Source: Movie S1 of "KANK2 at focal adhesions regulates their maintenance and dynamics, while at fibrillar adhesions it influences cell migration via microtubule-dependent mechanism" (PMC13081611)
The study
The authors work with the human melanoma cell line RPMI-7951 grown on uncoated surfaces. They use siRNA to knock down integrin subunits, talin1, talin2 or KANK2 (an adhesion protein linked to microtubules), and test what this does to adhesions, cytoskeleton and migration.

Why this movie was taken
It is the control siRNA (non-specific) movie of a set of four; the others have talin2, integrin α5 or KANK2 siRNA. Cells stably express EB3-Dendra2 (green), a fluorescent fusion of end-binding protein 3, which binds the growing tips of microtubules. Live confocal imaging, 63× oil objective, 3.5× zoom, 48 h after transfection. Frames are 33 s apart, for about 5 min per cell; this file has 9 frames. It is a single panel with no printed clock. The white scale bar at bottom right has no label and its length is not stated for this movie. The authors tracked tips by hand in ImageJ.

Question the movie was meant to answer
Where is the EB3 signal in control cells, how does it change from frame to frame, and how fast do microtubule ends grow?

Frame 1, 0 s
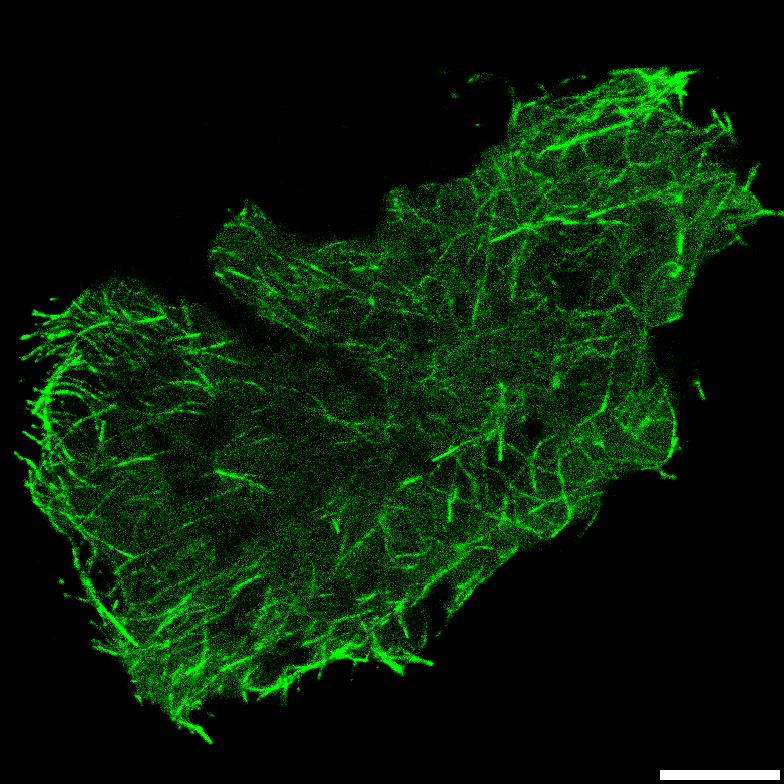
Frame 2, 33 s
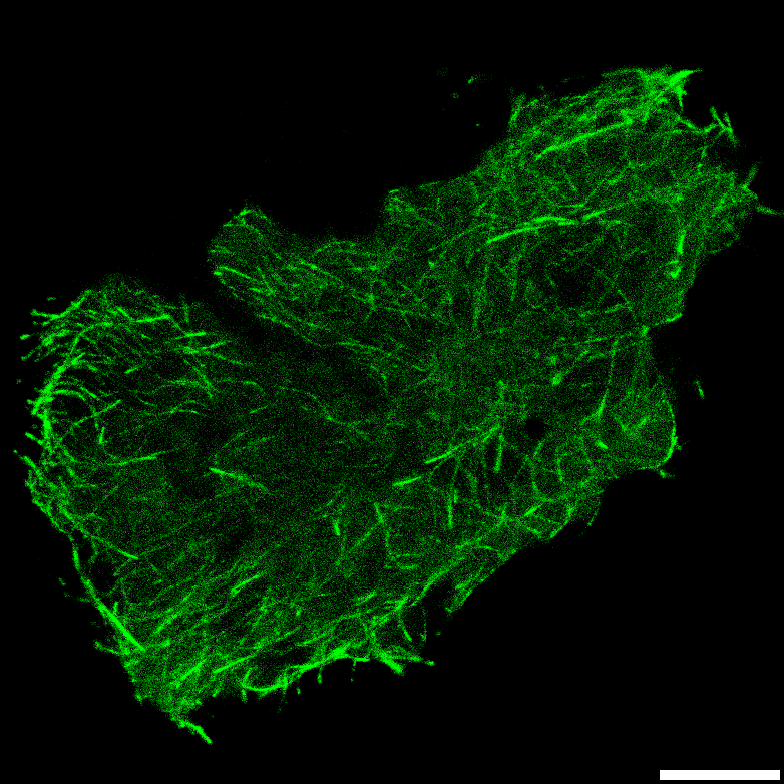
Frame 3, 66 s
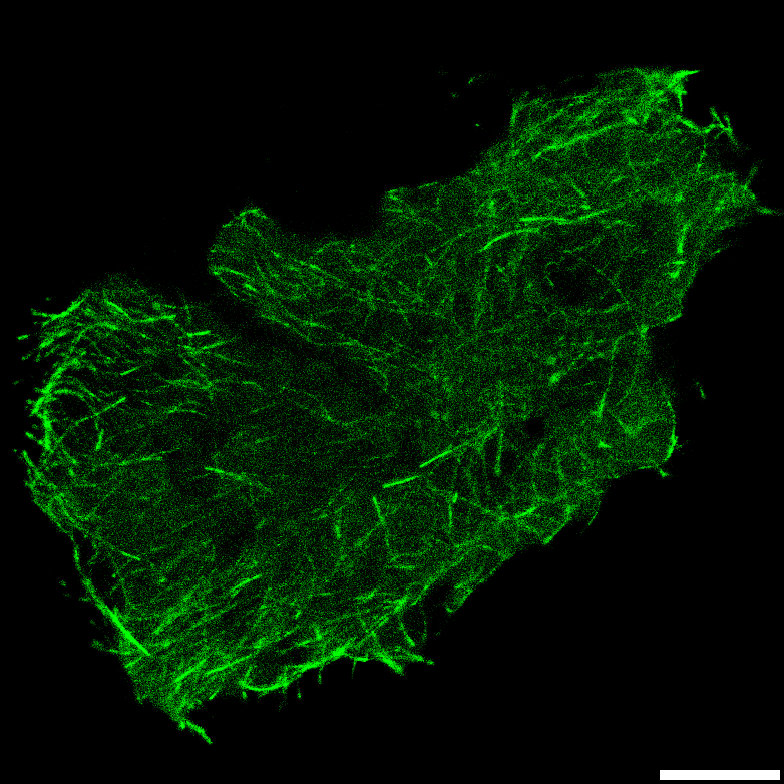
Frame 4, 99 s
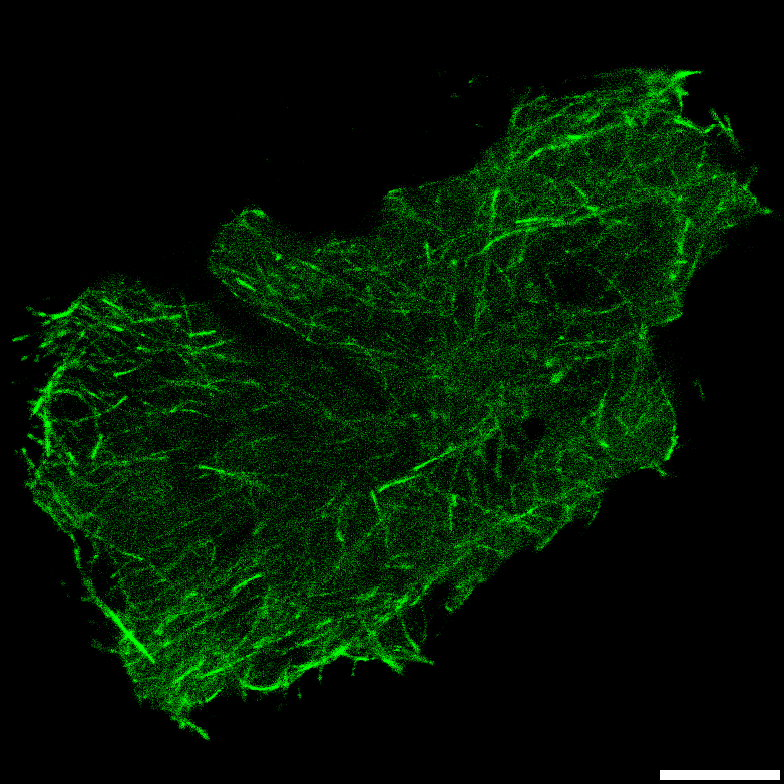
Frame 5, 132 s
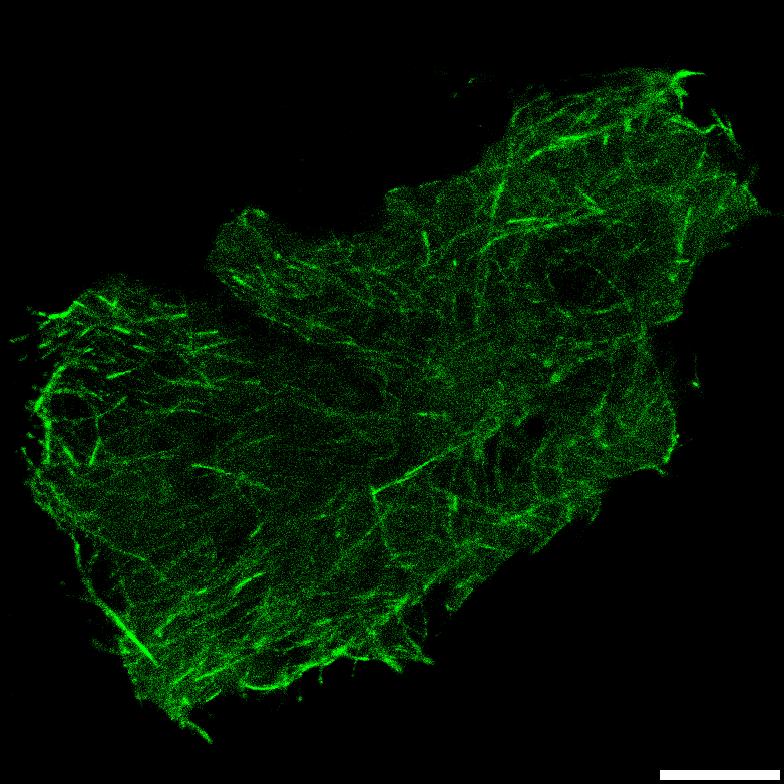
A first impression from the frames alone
Long EB3 zones travel slowly and persistently, so EB3 seems to stay on new lattice for about a minute. Seen: one bright streak inside the rounded lobe can be followed through nearly all frames. Its front and rear both move toward the lower flank while its length stays near 0.2 of the scale bar, so it is a travelling EB3 zone and not a static bundle. It advances only about 0.04 bar per 33 s on average and nearly stops at the end. Other tips take similar small steps. Inference: zone length divided by speed gives EB3 residence of one to a few minutes, whatever the bar length. Known: EB3 dwell in HT-1080 cells is about 2 s, with growth near 14 µm/min (PMC8606533). Slow growth normally gives short comets, so long and slow together point to delayed cap maturation, EB3 excess holding the lattice in a binding-competent state, low temperature, or a frame interval that differs from the stated one.

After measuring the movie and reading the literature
EB3 lingers on slow-growing microtubules in one cell
In one control melanoma cell, two cleanly followed microtubule tips crept forward slowly and newly lit spots stayed lit for one to three minutes at the stated frame interval, far longer than the seconds usually reported, but temperature, marker dose and a wrong interval were not tested.

The tests that would settle the cause could not be run: no stage temperature, EB3 dose, raw metadata, fast imaging or second control cell is available. What follows concerns one control cell, two clean tips and 78 arrival events.

EB proteins mark the newest stretch of a growing microtubule and leave as it matures, so zone length over speed gives the life of the zone. In HT-1080 cells it is about 2 s, and comet length rises with speed.

The reader's streak is real. It is isolated, present in all nine frames, and both ends move. Its front advances 6.2 px per frame, median length is 24 px or 0.20 of the bar, and it halts at the end, though it lengthens to about 31 px. Drift is under 0.4 px. A second tip is born at frame 2, reaches a steady length in about two frames, and runs at 10.4 px per frame. Spots on its track light sharply and fade over two to four frames after bleach correction. Wrongly linked fast comets would not do this. At 33 s the two tips give about 128 s and 60-65 s.

Across the cell, newly lit spots keep 80% of signal one frame later, against 1% when frames are displaced. The fitted 118-187 s exceeds what the second tip gives. Static fibres probably inflate it: 218 of 341 automatic links did not move.

The three knockdown movies keep only 35%, 30% and 10%, so the minute-scale zone repeats in none of them. In the KANK2 and alpha5 movies the curve looks the same run backwards, so their cap lifetime is not resolved, and scan blur may set their length. Length did not follow step in any movie, which argues against reading length over speed tip by tip.

Why so slow is inference. The Methods give no temperature for live imaging; cooling could slow growth and maturation together. Against it, no warming trend appears. Excess EB3 is plausible, but the talin2 cell seems to have more and fades faster. A 13 s interval, used by the group before, would still leave about 25-50 s.

Slowing GTP hydrolysis is known to stretch the EB3 zone in vitro, so the kind of effect is known. The source paper plots relative velocity and shows this very cell, but in what I read neither length nor lifetime. The finding is best used as a prompt to check temperature, interval and EB3 dose before reading these speeds as adhesion biology.

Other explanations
Wrong or movie-specific frame interval (about 20%): a shorter real interval would bring speed and lifetime nearer usual values; the group's 2023 paper used 13 s with the same objective and zoom. Against: Methods, Fig. S8 and '33 s for five min' agree with 9 frames. At 13 s A and B would still give about 25-50 s (arithmetic).

Fast comets wrongly linked (under 5% for A and B): excluded there by isolated smooth steps and fixed-point fading. Not excluded for the alpha5 movie.

Static bundle or drift for A and B (under 2%): front and rear both move, drift under 0.4 px. For the population curve, static or lattice-labelled fibres are a live rival, since 218 of 341 links were static.

Scan blur: at most about one step (6-10 px of 20-24 px) and cannot keep a fixed spot lit 2-4 frames in control (inference). In the KANK2 and alpha5 movies steps are about equal to length, so blur could set the length.

Adhesion biology, KANK2/alpha5 slowing both growth and cap maturation (about 10%): agrees in direction with Fig. 7F, but one cell per condition, and forward and reversed curves do not separate in alpha5 (0.10, 0.09) or KANK2 (0.30, 0.24, intervals overlap), so cap lifetime is unresolved there.

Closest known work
Nearest opened: PMC8606533: EB3 in HT-1080 cells, decoration time about 2 s, growth 13.9 um/min, 37 C in the imaging chamber, comet length rises with speed. Same kind of marker; here zones last far longer and length does not track step.
PMC7018511 (opened): slower GTP hydrolysis gives longer-lived EB3 zones (about 0.2 per s wild type, four times slower in E254D); purified tubulin, tens of seconds at most.
PMC13322201 (opened): EB1 comet length scales with growth at each cell-cycle stage and the slope differs between stages.
PMC10353188 (opened, passages): same group and plasmid in MDA-MB-435S, 13 s interval, relative velocity.
Abstract only: PMC3672205, VEGF suppresses dynamics, lengthens EB1 comets and puts EB1 along microtubules; PMC4791250, ATIP3 and EB1 turnover; PMC6398475, EB1/2/3 exchange fast in vitro.
Left as new: only the minute-scale zone in 1 RPMI-7951 cell, of unknown cause.

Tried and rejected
Tracks D and E and two KANK2 paths: not clean, dropped; most exponential fits unstable. Automatic step finder: 64% static links in control, weak same-frame control, steps capped at 35 px, so rank only. Frame-shuffled control is not a clean null (0.06, then 0.65 at +2, because the order puts near neighbours two apart); the rolled control is. EB3 dose from noise did not order the movies by persistence. No warming trend. Arrival thresholds scale with each movie's own contrast and give 78 events in control against 233-355 elsewhere, so events are not matched between movies. No conversion to micrometres, as the bar is unlabelled. Searches on temperature, light damage and EB overexpression gave no direct match.

